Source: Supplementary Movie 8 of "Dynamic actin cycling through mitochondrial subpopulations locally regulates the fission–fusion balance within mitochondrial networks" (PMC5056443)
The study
The authors use live-cell confocal imaging of cultured cells to ask how the actin cytoskeleton relates to mitochondria and to the balance of mitochondrial fission and fusion across the whole cell. Most of the work is in HeLa cells.

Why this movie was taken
It repeats the basic two-colour imaging in a different cell line, COS-7, to compare with HeLa. The cell is living, with no drug treatment stated, and transiently expresses LifeAct-GFP, which preferentially labels filamentous actin, and Mito-DsRed2, a mitochondrial matrix marker. There are three panels of the same field: left, F-actin in grey; middle, mitochondria in grey; right, the merge, with F-actin green and mitochondria magenta. White arrows in the merge were added by the authors. Imaging was by spinning-disk confocal with a 100x objective at 37 °C, one frame every 5 s; the printed clock (min:sec) runs from 00:00 to 15:55. Scale bar 10 µm.

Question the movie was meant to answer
In COS-7 cells, how is F-actin distributed relative to the mitochondria, and does this distribution change over about 16 min?

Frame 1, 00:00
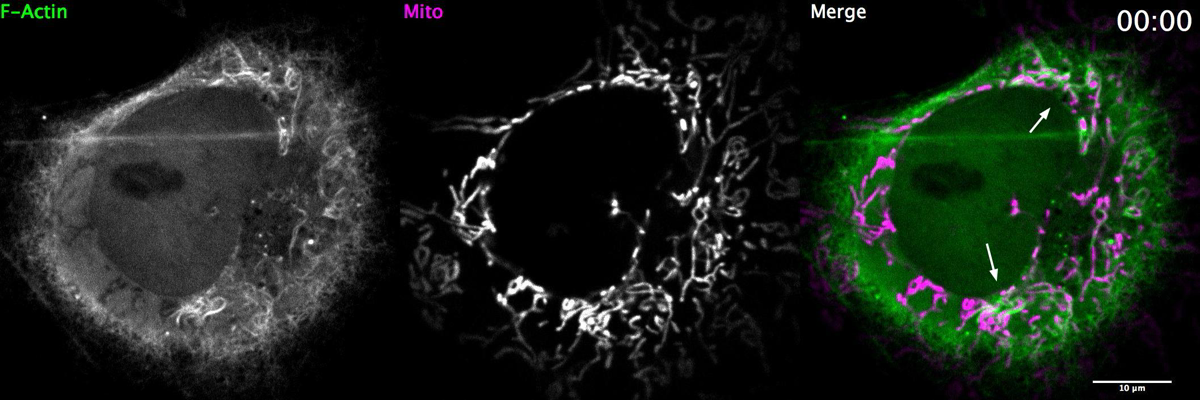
This COS-7 cell holds its mitochondria as a dynamic population that divides and fuses. Division depends on the dynamin-like GTPase Drp1, and fusion on mitofusins and OPA1. In other work, actin polymerised at mitochondria by formins such as INF2 or by Arp2/3 helps Drp1 constrict them, so where filaments assemble could bias the balance locally. The movie asks whether actin treats all mitochondria alike, and whether that pattern changes over 16 minutes.

At the start it does not treat them alike. LifeAct marks a dense filament meshwork toward the cell margin, but it also traces bright loops and outlines around mitochondria in two perinuclear groups, near the authors' arrows, with fainter loops on coiled mitochondria farther out on the flank that joins them. A small actin curl also coincides with the mitochondrion lying within the nuclear outline. The mitochondria on the opposite flank of the nucleus lack such coats; there some appear as dark gaps in the diffuse cytoplasmic LifeAct. The even nuclear haze, excluded from the nucleolus, is probably unbound or monomer-bound probe rather than filaments.

Mitochondria in both kinds of region include short rods and longer, curved tubules, so actin's presence does not yet predict a shape. One frame cannot show whether these coats are fixed or transient, or whether fission is under way.

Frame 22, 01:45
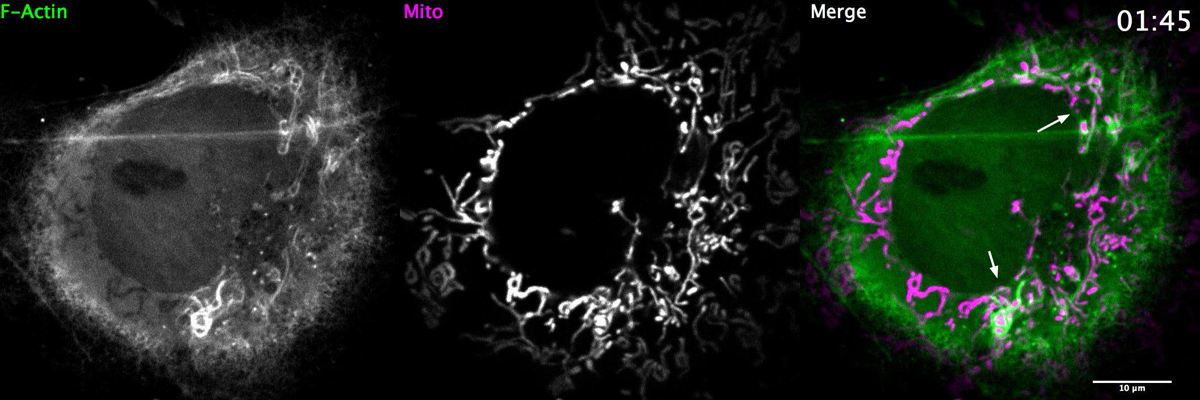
Actin is remodelling on the mitochondria within about a minute, so the coats are dynamic assemblies rather than fixed scaffolds. In the group below the nucleus, the loose LifeAct loops tighten by 00:35 into a compact bright knot, which persists and partly opens by 01:45, with a curved extension toward the nucleus. Beside the nucleus, actin now also traces long mitochondria more continuously, and farther out a bright loop forms around a coiled mitochondrion by 00:15 and draws in onto it by 01:10. The upper rim keeps its coats throughout, and the mitochondria on the opposite flank remain uncoated, so the asymmetry holds so far.

Within the knot, mitochondria that began as tangled tubules coil, and by 01:10 several appear as short, stacked rods. This fits actin-assisted, Drp1-dependent fission, but folding or tubules leaving the optical section could look similar. Long tubules also persist next to actin, so a coat does not force immediate division. Filaments are probably assembling and disassembling locally, but a directional shift between groups is not yet established.

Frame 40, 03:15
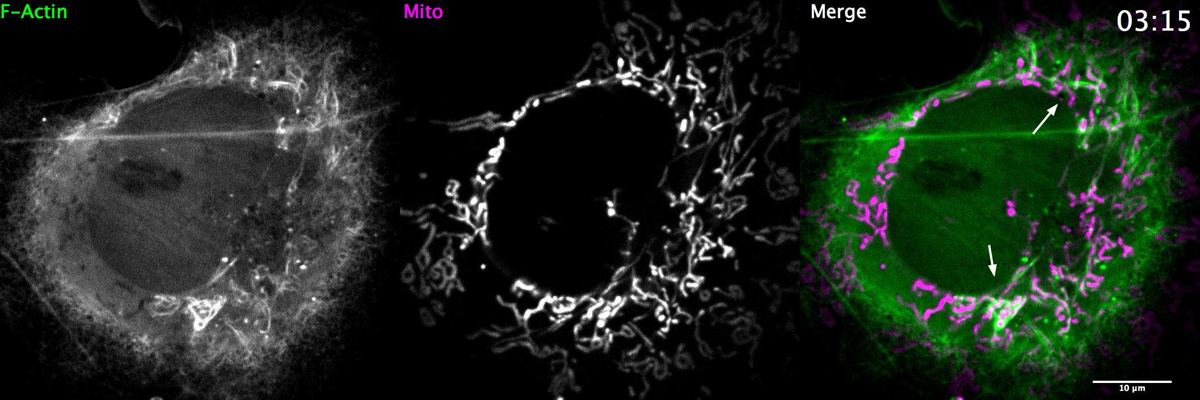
Actin is now shifting which mitochondria it coats, while older coats come apart. The knot below the nucleus stays bright throughout, lengthening by about 02:15 and opening into a triangular mesh by 03:15. By then LifeAct has jumped about 4 µm along the lower nuclear rim, toward the previously uncoated flank, and outlines a neighbouring clump of mitochondria. Coats at the top of the upper rim weaken by about 03:00. Actin then brightens at both ends of that rim, including on beaded mitochondria at the end nearest the uncoated flank, so the upper group is not moving one way. The actin curl on the mitochondrion within the nuclear outline also disappears. Its two beads and thin tether remain, so the coat was lost without the organelle dispersing.

Disassembly in some places with assembly on adjacent mitochondria would make actin appear to travel without whole filaments moving. This suggests spread, but one patchy advance is not yet a wave.

Under the knot, mitochondria remain mostly short and crowded. Slender tubules extend along the nuclear rim from about 03:00 with a LifeAct strand beside them, so microtubule motors or actin could be moving them. Uncoated tubules also refold, so reshaping does not require a visible coat.

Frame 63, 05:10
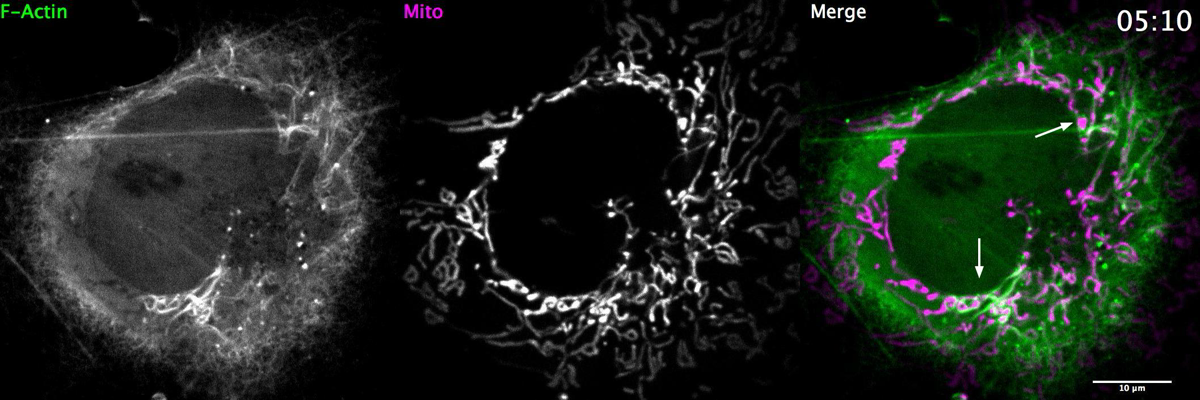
Actin strengthens on the lower mitochondria and spreads at both ends of that group, so this interval does not yet show a one-way wave. After its jump along the lower rim, the edge nearest the uncoated flank stays within about 1 µm until 05:10, while the outlines behind it brighten. From about 03:55 the compact knot loosens into a broader coated row. At the same time LifeAct strands grow the other way, along the rim toward the nuclear indentation, and by 05:10 they are among the brightest in the group. In the upper group, actin rings beaded mitochondria at the rim end nearest the uncoated flank, strongest near 04:00 and waning by 05:10, while coats also strengthen on tubules beside the nucleus. A rounded mitochondrion there largely loses its actin edge but keeps its shape. Filaments probably assemble and disassemble in place. The straight cable across the nucleus stays put, but it is probably cortical, so it says little about whether coats slide.

The newly coated mitochondria along the lower rim change from clumped tubules to beads and short rods, consistent with fission, although I cannot resolve individual scissions. Long tubules still run beside actin in the upper group, while mitochondria on the uncoated flank spread into branched tubules.

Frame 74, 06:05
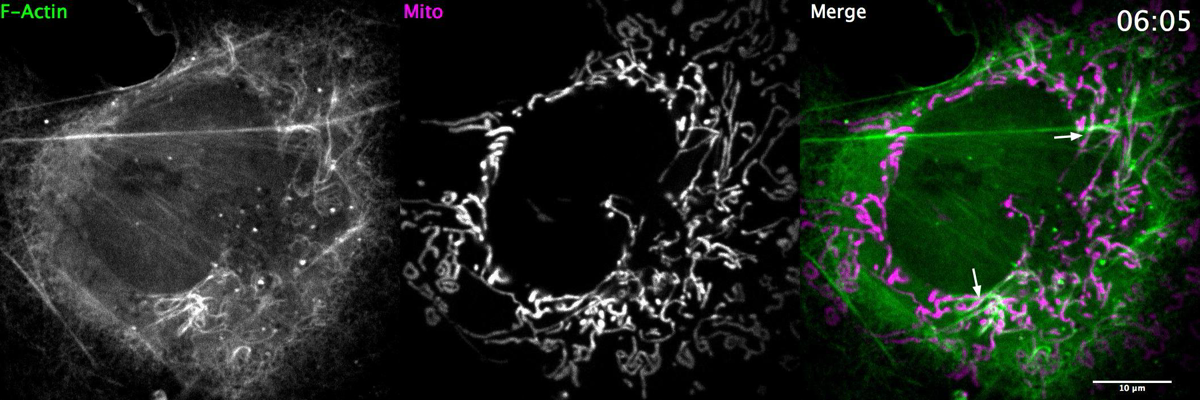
Actin clears from mitochondria along the upper nuclear rim but stays on those beside the nucleus, so the upper group shifts around the nucleus by losing its rear. Between about 05:10 and 05:55 LifeAct contrast on the rim mitochondria falls by roughly 30%, while the mitochondria themselves stay as bright, so coat loss is a better explanation than defocus. Long tubules beside the nucleus keep their outlines. Below the nucleus, the outlines along the row hold until about 05:40, then draw into a starburst of strands by 05:45 to 06:05. The mitochondria farthest toward the uncoated flank lose their distinct edges, so this front has probably stalled or is being rebuilt.

From about 05:40, stress fibres sharpen under the nucleus and at the margins as the nucleolus fades, suggesting a shift in focal plane rather than new fibres. The cable brightens with them, which supports a cortical position.

Mitochondria in the starburst look like small rounded beads and short rods. On the uncoated flank, a clump resolves into stacked short rods by 06:05: fission without a visible coat, or a coil seen in another plane.

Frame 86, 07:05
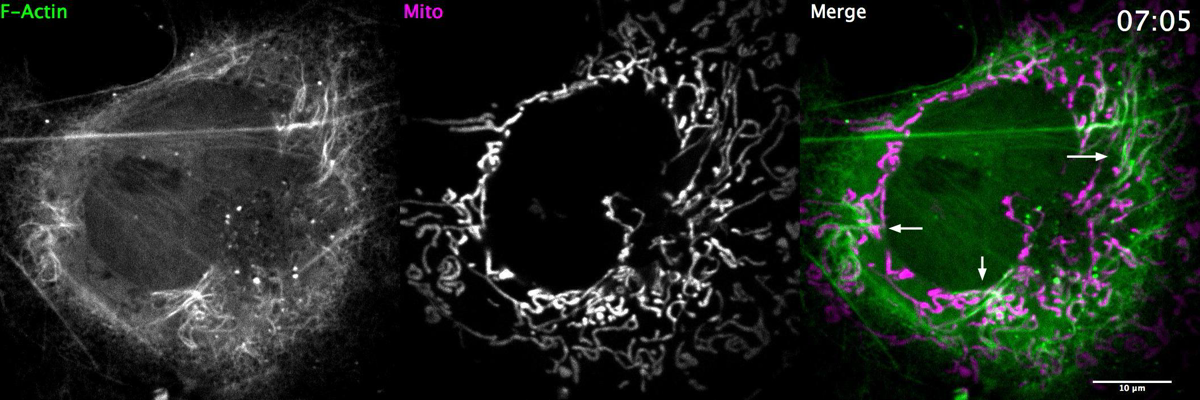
Actin has begun assembling on mitochondria of the flank that has lacked coats since the start, so that uncoated state was temporary. LifeAct there is diffuse until about 06:35. By 06:45 thin curls appear, and by 07:05 they are bright loops and rings, some following curled mitochondria. Those mitochondria were already in view, so a focus shift alone is an unlikely cause.

The new assembly lies ahead of the lower group in its earlier direction of drift, but the lower starburst persists and coatless mitochondria separate them. Actin therefore probably nucleated afresh here, perhaps by Arp2/3 or formins, rather than sliding across; the advance looks more like a jump than a smooth front. The upper group meanwhile extends along long tubules beside the nucleus, in the same rotational sense.

The newly coated mitochondria show no clear burst of division yet. Higher on that flank, the stacked rods seen at 06:05 lose their stacking within about 10 to 20 seconds, favouring a shifting coil over the fission I considered.

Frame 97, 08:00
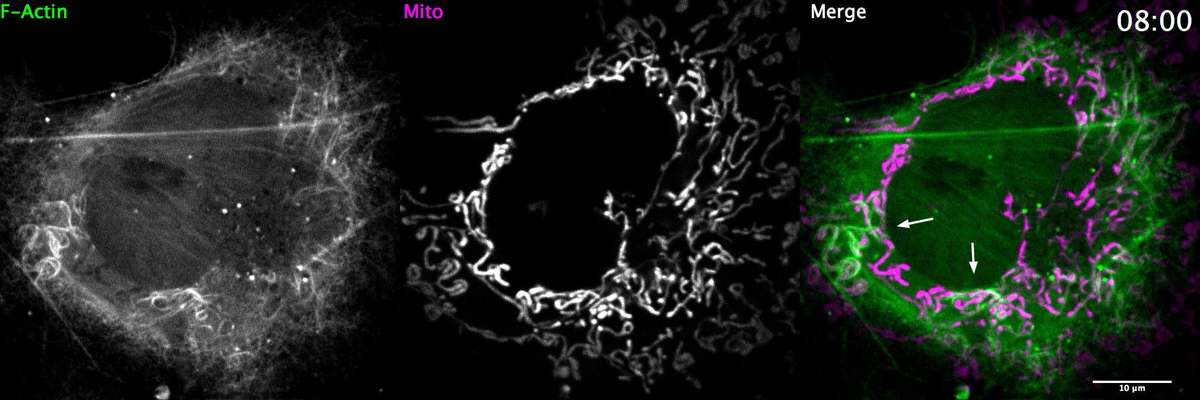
Actin keeps building on the newly recruited flank while the upper group wanes and the lower group shrinks to a bright core. LifeAct on the flank closes into brighter, thicker rings and coils around curled mitochondria, and the coats spread along the flank, so assembly is outpacing disassembly. The starburst below the nucleus loosens into loops and loses its strands near the indentation and on its outer side, but its core along the lower rim stays as bright as before. The upper group thins to fainter strands. Gain and loss in the same interval fit local turnover better than focus drift.

The newly coated mitochondria remain curled tubules, without obvious fragmentation. Meanwhile, a side arm of the nuclear-outline mitochondrion separates as a short curl by 07:35, probably fission; no coat is visible there, although actin puncta, probably on vesicles, lie nearby. From about 07:40 a slender tubule from the upper rim extends roughly 6 µm in 20 seconds, about 0.3 µm/s, a speed suggesting microtubule motors. It meets the curl at 08:00; whether the membranes have fused is not yet clear.

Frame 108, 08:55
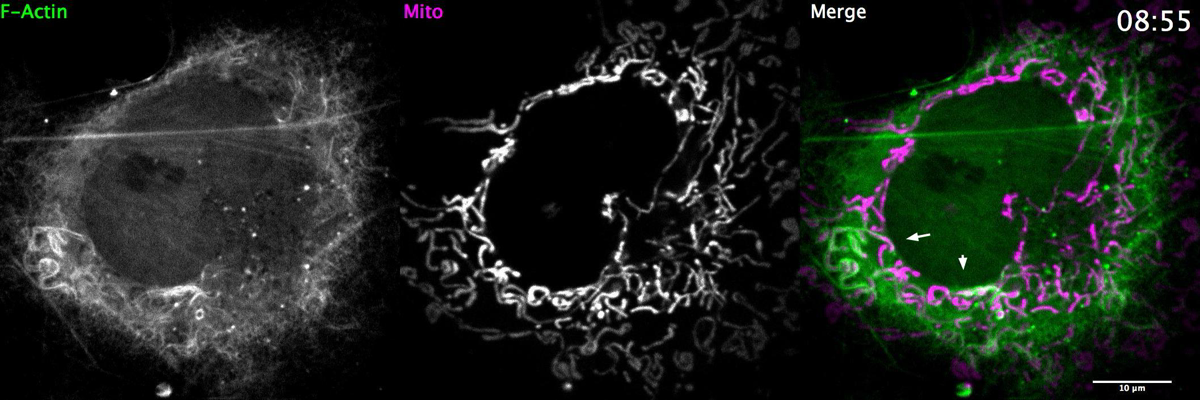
Actin assembly now bridges the gap between the lower group and the newly recruited flank. Until about 08:30 the mitochondria between them have little coat. By 08:45 to 08:55 a loose mesh of LifeAct filaments surrounds them, and from the flank a curved strand reaches the nuclear rim. The intervening region was therefore skipped only briefly, although it filled in after the sites on either side rather than in strict sequence.

The lower group's loops close up by 08:30 into a bright band along the rim, which barely advances afterwards. On the flank, the uppermost loop fades by 08:30 while the coils below stay bright, so neighbouring coats have different lifetimes. Fading stress fibres suggest some focal drift, which could contribute to that loss.

A small LifeAct ring beside the band encircles a rounded mitochondrion by 08:55, showing that actin follows organelle shape closely. Other coated mitochondria remain curled, without clear scission. The slender tubule and the curl stay joined, move together and by 08:55 form one continuous, bending tubule, strong evidence that they have fused. This happens without a visible actin coat, although an actin punctum sits at the join.

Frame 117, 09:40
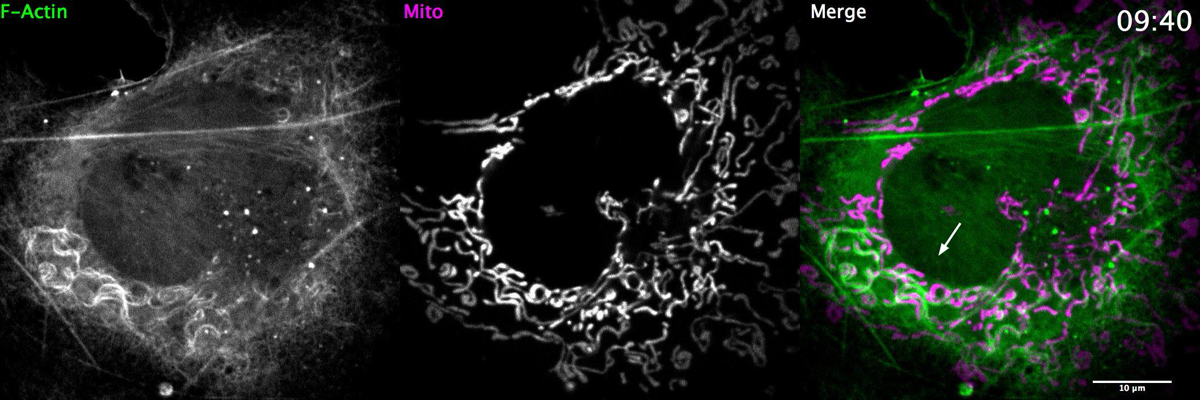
Actin's two neighbouring assemblies have merged into one, and its lower-rim edge is thinning. Until 09:10 the loose bridging mesh only slowly gains filaments, while the bright band persists below the nucleus. By 09:20 the mitochondria in the gap carry distinct curved coats and the band thins. At 09:40 these coats form thick arcs continuous with the flank, whereas the former band keeps only fine loops, its LifeAct contrast down by about 40%. The focal plane shifts at 09:40, which may exaggerate that loss, but the adjacent coats roughly double over the same interval. Filaments probably disassemble on one set of mitochondria as others nucleate new ones. The flank coils persist, so clearance is uneven.

Mitochondria losing the band remain as rings and short rods, so uncoating brings no immediate re-elongation. Newly coated ones are bent and crowded, leaving fission unresolved.

The fused tubule that linked the upper rim to the indentation breaks at about 09:20. By 09:40 its upper part has retracted toward the rim, while the lower part stays with the indentation mitochondria. No coat is visible there. This is probably fission after fusion, and it could have shared contents between two parts of the network.

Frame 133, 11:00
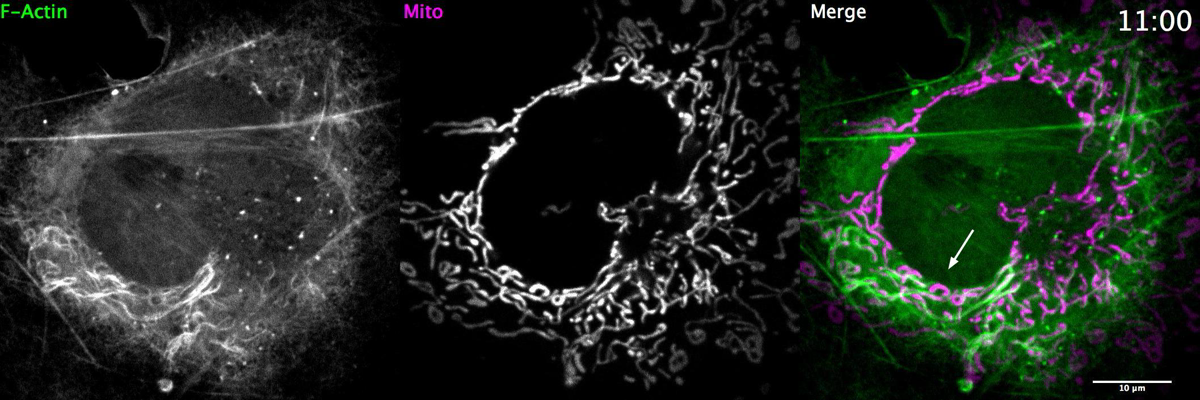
Actin regrows along the lower nuclear rim and back to the indentation, so the assembly does not advance in one direction only. A thin curved strand of LifeAct joins the flank arcs to this rim by 09:55, brightens through 10:20, and by 11:00 has become a thick band of parallel filaments reaching toward the nuclear indentation, opposite to the earlier drift. The stretch nearest the indentation had been coated near 04:40 and almost empty around 09:00, so the same place is re-used after several minutes. Meanwhile the flank coils fray and dim slightly, while small new loops appear just beyond them in the original direction. Local nucleation on mitochondria that recover quickly could explain regrowth behind the front. Farther out, separate loops condense into a bright mass near the cell edge.

The band overlaps rim mitochondria that include curved tubules and rings, again without clear scission. Along the upper rim, which lost its actin earlier, about ten separate mitochondrial pieces at 04:00 have become two or three long, nearly continuous strands by 11:00. That fits net fusion where actin has gone, as reported for the interphase actin wave in other cells (PMC11076292), but end-to-end alignment would look the same.

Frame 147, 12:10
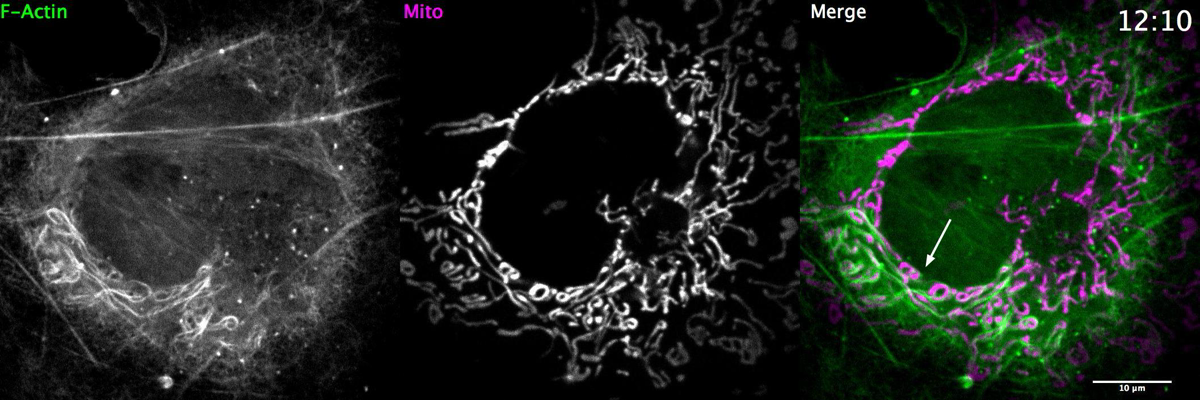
Actin coats lengthen up the flank while the regrown band on the lower rim persists, so the coated zone widens rather than moves on. The flank coils dim slightly but do not clear. Strands where flank and rim meet gather into a bright starburst by 11:25 to 11:35, then open by 12:00 into long, nearly parallel filaments following the nuclear rim. Ahead of them, a loop barely visible at 11:00 steadily brightens into a strong hairpin by 12:10. Near the nuclear indentation the band holds its strength until about 12:00 and has thinned only slightly by 12:10. The dense mass farther out also opens into separate rings and loops around small mitochondria. Turnover on individual mitochondria probably drives this, with filaments bundling and splaying within a coat.

The flank mitochondria under the parallel coats include long tubules, and rings persist along the lower rim, so coating still does not mean immediate fragmentation. Along the uncoated upper rim, the nearly continuous strands look beaded and partly broken again by 12:10, weakening the case for lasting fusion there, although fainter fine fibres over the nucleus suggest slight focal drift.

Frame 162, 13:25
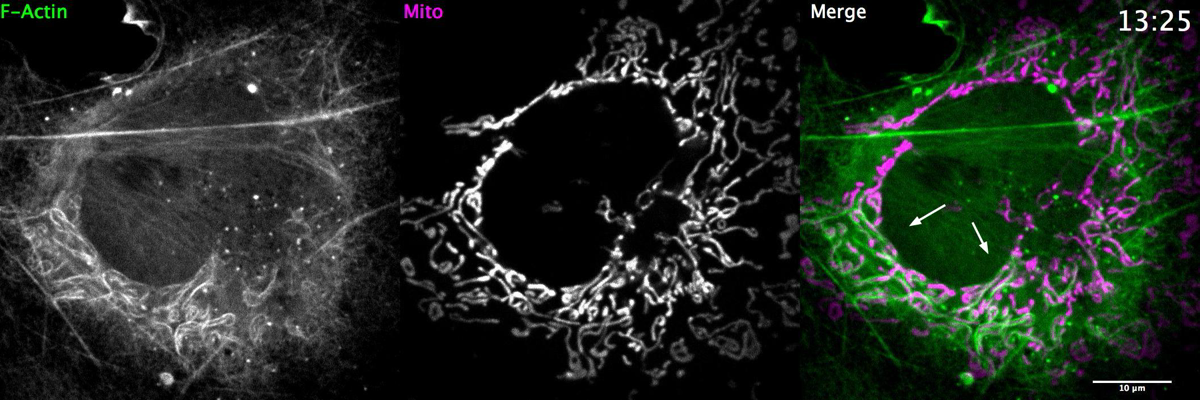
Actin on the mitochondria is separating into two centres of activity. The long parallel coats that ran from the flank onto the lower nuclear rim shorten, and from about 12:55 the rim mitochondria between the two ends carry less LifeAct, about 40% below 12:10 by 13:10, matching the authors' change from one arrow to two. The flank's upper boundary begins to move: faint outlines reach a mitochondrial cluster just beyond the hairpin by 13:10 to 13:25. Behind it, thick loops become thinner, more even outlines spread over more mitochondria. Near the nuclear indentation, actin persists and extends outward, and by 13:10 to 13:25 strands reach away from the nucleus along neighbouring mitochondria. Coats probably disassemble between two sites where nucleation continues.

Flank mitochondria under the coats appear as shorter segments by 13:25, with mean traceable lengths near 4 µm against about 5 µm before 12:10. This fits delayed actin-assisted fission, but crowding hides individual scissions, and loss of overlapping filaments could exaggerate the breaks.

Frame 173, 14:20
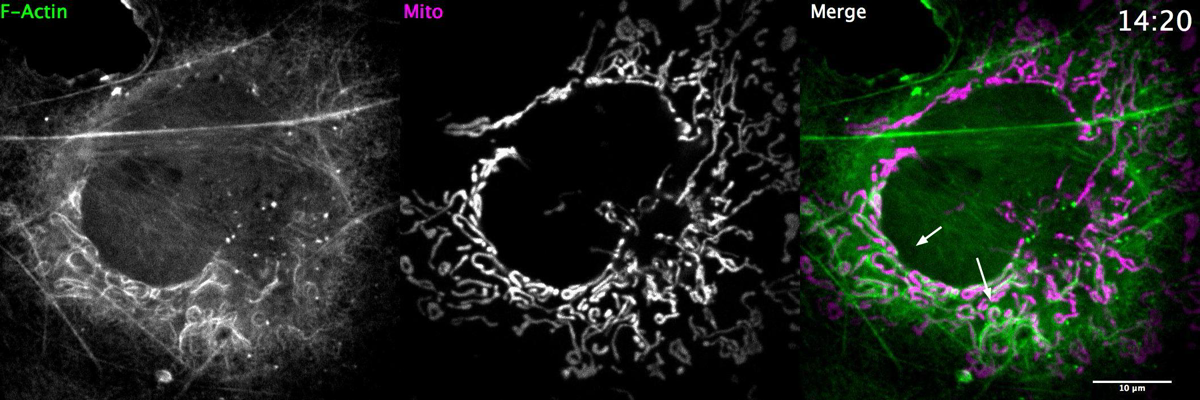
Actin re-coats the lower-rim mitochondria between the two centres, so the gap was brief and the coats again form one continuous arc from flank to indentation. The gap starts to fill after 13:25, and by 14:20 to 14:25 the rim there carries more LifeAct than before it opened. On the flank, LifeAct builds on a mitochondrial cluster just above the old boundary, clearly by 13:50 and strongest by 14:10 to 14:20, while the long coats below thin into finer outlines. Near the indentation, the diagonal strands shrink into a thin line hugging the nuclear rim from about 14:00. Farther out, thick arcs around larger loops give way in places to smaller loops around individual mitochondria. Local nucleation with patchy disassembly probably drives this: the upper edge creeps forward, but the interior empties and refills instead of clearing for good.

Outer mitochondria beside the loops appear as short rods and small rings, compatible with fission but without a traceable scission. Intact hairpins under the flank coats, with traceable lengths back near 5 µm, weaken the case for delayed fission there; some of those breaks were probably crowding or tubules leaving focus.

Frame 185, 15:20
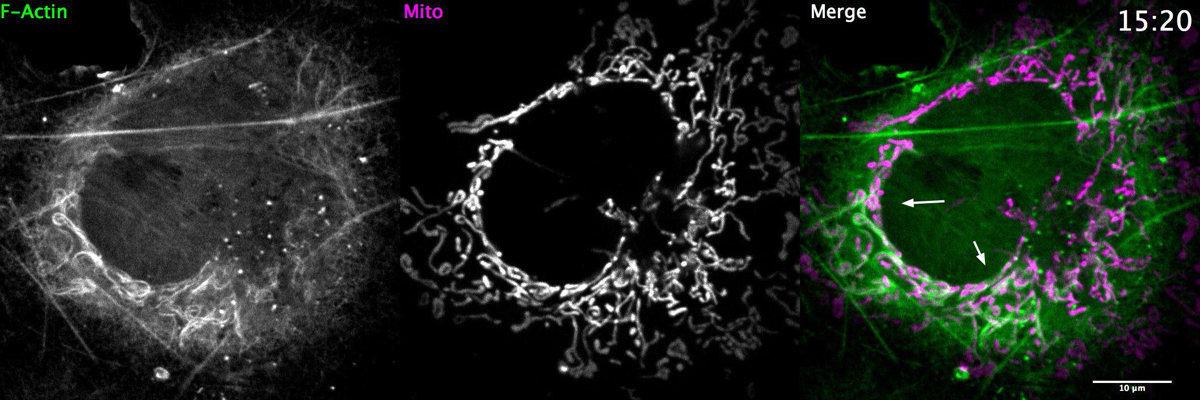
Actin at the flank front comes off the mitochondria it had just coated, so even the leading coat is short-lived. LifeAct encloses the small rounded mitochondria at the rim until about 14:50, then falls to roughly a third by 15:15, although the mitochondria stay in place. Ahead of them only a thin strand runs along the rim toward the cable, and most mitochondria there remain bare. The coat behind thickens through 15:10 to 15:20 into a bright strand reaching back to the lower rim. The front therefore pauses while its rear rebuilds, which argues against a simple wave that assembles ahead and clears behind.

Towards the indentation, the thick outer arcs shrink from about 14:50 as finer strands appear on nearby mitochondria. Actin along that part of the rim weakens slightly without shifting, so this end of the arc is thinning rather than travelling. Local nucleation and loss probably continue throughout the arc.

Under the newly thickened flank strand, elongated mitochondria persist, and the rounded ones show no traceable scission; new coating still brings no immediate fragmentation.

